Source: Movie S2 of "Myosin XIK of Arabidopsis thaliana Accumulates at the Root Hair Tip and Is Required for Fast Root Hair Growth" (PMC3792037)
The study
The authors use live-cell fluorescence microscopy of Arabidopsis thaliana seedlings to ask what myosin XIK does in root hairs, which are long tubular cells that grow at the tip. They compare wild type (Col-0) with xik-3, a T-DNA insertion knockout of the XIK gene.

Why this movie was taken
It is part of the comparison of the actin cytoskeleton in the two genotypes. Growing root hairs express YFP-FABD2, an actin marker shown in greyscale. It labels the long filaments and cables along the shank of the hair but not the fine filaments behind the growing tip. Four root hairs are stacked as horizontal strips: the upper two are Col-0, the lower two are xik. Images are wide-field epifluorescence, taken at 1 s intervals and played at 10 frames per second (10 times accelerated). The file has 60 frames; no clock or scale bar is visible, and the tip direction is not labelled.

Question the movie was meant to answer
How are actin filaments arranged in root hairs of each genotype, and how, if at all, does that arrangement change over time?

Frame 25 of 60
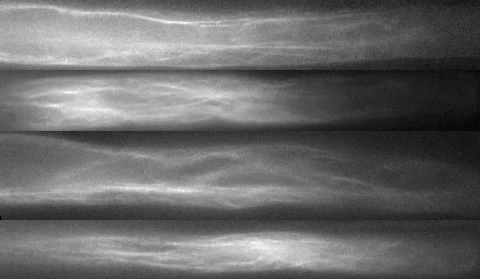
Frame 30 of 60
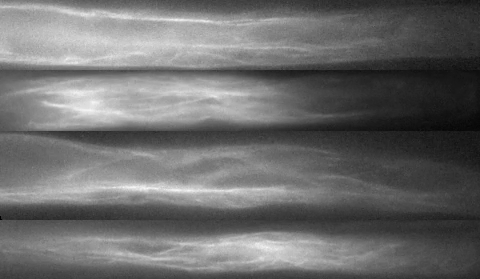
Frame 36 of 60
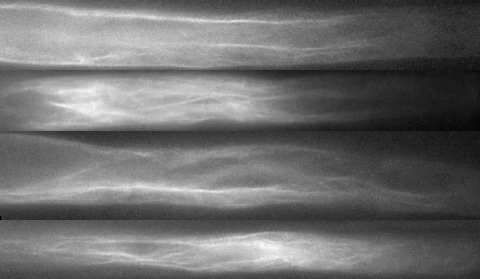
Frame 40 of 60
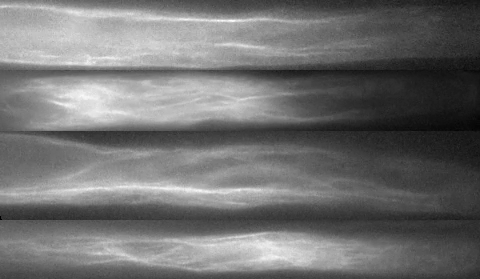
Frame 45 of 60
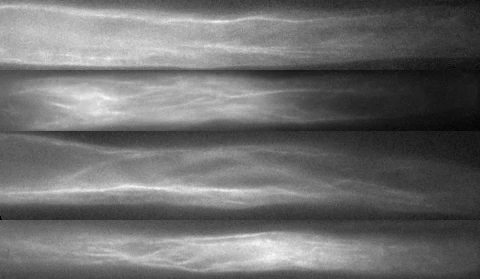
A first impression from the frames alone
One actin strand drifts steadily toward the dimmer end while its neighbours turn over in seconds. Frames: from about frame 26-30 to frame 56-60 the free end of this strand, and the patch edge it projects from, shift gradually toward the dimmer shank by very roughly a third of a hair width. The strand keeps a similar oblique course throughout. Links nearby appear and vanish within 2-4 s. The notes record the strand persisting, but not this displacement. Established: plant actin bundles can slide or be carried by myosins and by streaming. Inference: an intact bundle or the whole patch may be transported lengthwise in a slow mode, distinct from the fast re-bundling. Gradual loss at the trailing end, or a shift in depth, would look similar.

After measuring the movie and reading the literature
Actin cables sweep sideways as the hair grows
In one growing wild-type root hair the front of the bright actin zone creeps towards the growing tip, partly because the tip itself advances, while the strand said to drift lengthwise is a cable visible for about 12 seconds that shifts sideways and is then lost.

What could not be tested comes first. Whether the strand also slides along its own length needs marks on the strand; my texture test failed its own control, and bleaching or an organelle marker is not available.

The first reader saw one actin strand in the second wild-type hair keep its course while it, and the edge of the bright patch, shifted toward the dim end. Two things are mixed here.

The patch edge does move: 14.6 px in 60 frames (95% 12.9-16.3), with the hair outline still to 0.1 px. But the dim end is the growing tip: its dome shows at raised contrast, and Fig 3A has the same layout. The tip moves forward 6.7 px in the same minute, about 1.3 um/min if the pixel is 0.2 um, close to the wild-type rates reported. Nearly half of the shift therefore matches growth. The remaining 8 px is uneven: at the same level the upper and middle thirds gain 22 and 18 px and the lower third none, although at a dimmer level the lower third gains about 6 px. Nor is the shift special to this hair: measured the same way, the front advances at every level in 2 of 4 hairs, one wild-type and one xik.

The strand, 1 of 1 followed, is not seen as a clear line before about frame 36. At three of four columns it moves toward the upper wall, by 7-9 px in 12 s; at x=310 it hardly moves. Shifting its shape toward the tip never described its movement better than no movement, in 0 of 6 intervals. A shankward shift fitted better than a sideways one in 5 of 6, though with less overlap; this fits a sweep running toward the shank, opposite to the claim. The bright stretch extends backward, its front withdraws, and after about frame 50 the trace jumps to another strand. Such movement is not the rule: 21 of 150 overlapping ridge tracks in this hair move 5 px or more in 12 s. Rotation in depth could look the same in wide-field images.

The paper already describes lateral, wave-like cable displacements in this movie, and Fig 6F plots a changing distance between front-most filament and tip in another cell. The nearest other paper opened, PMC3953408, reports bundles migrating between periplasm and hair centre. What is left is a small measurement: in one hair, for one minute, the cable front gained on the tip. The cause is untested.

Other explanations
1. Tipward transport of an intact bundle or patch. For: net tipward front shift. Against: tipward shape shift fails in 6 of 6 intervals; strand is lost; lower third lags at the 60% level; no coherent tipward flow in a check, a weak test. A small component is not excluded. About 8%.
2. Pure trailing-end disassembly. Against: the rear of the strand brightens between frames 38 and 47. About 2%.
3. Rotation or focus change in depth, so that cortical cables only appear to sweep. Wide-field data cannot separate this; patch mean brightness varies 163-174. About 15%.
4. Whole-hair drift: excluded in hair 2, outline shift 0.1 px or less.

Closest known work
PMC3792037 (source, opened): same movie, same sideways wave-like cable movement; does not compare front advance with tip growth in it. PMC3953408 (opened, passages): nearest other paper; GFP-ABD2-GFP time-lapse of Arabidopsis root hairs with bundles migrating between periplasm and hair centre; differs in its focus on circular bundles and mitochondria. What is left as new is only the front-versus-tip measurement in one hair. PMC6321563 and PMC2694364: abstract openings only, pollen tube bundles and mitochondria with actin turnover; not used as evidence.

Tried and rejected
Windowed correlation: lags scatter around zero, weak because strands cross. Along-strand texture lag: an idealised 0.5 px/frame slide was recovered, but realistic imposed slides of 0.15-0.5 px/frame gave nearly the same answer as none, so it is not evidence. My first argument, that a sliding strand would not change height, holds only for a straight strand; this one curves, so I tested the shape directly. Tracking failed at x=230 after frame 18 and x=280 after frame 50, and the strand trace jumped after frame 50. My first statement that other hairs show far smaller front shifts did not survive a second threshold method. Fixed grey-level thresholds were dropped for relative ones.

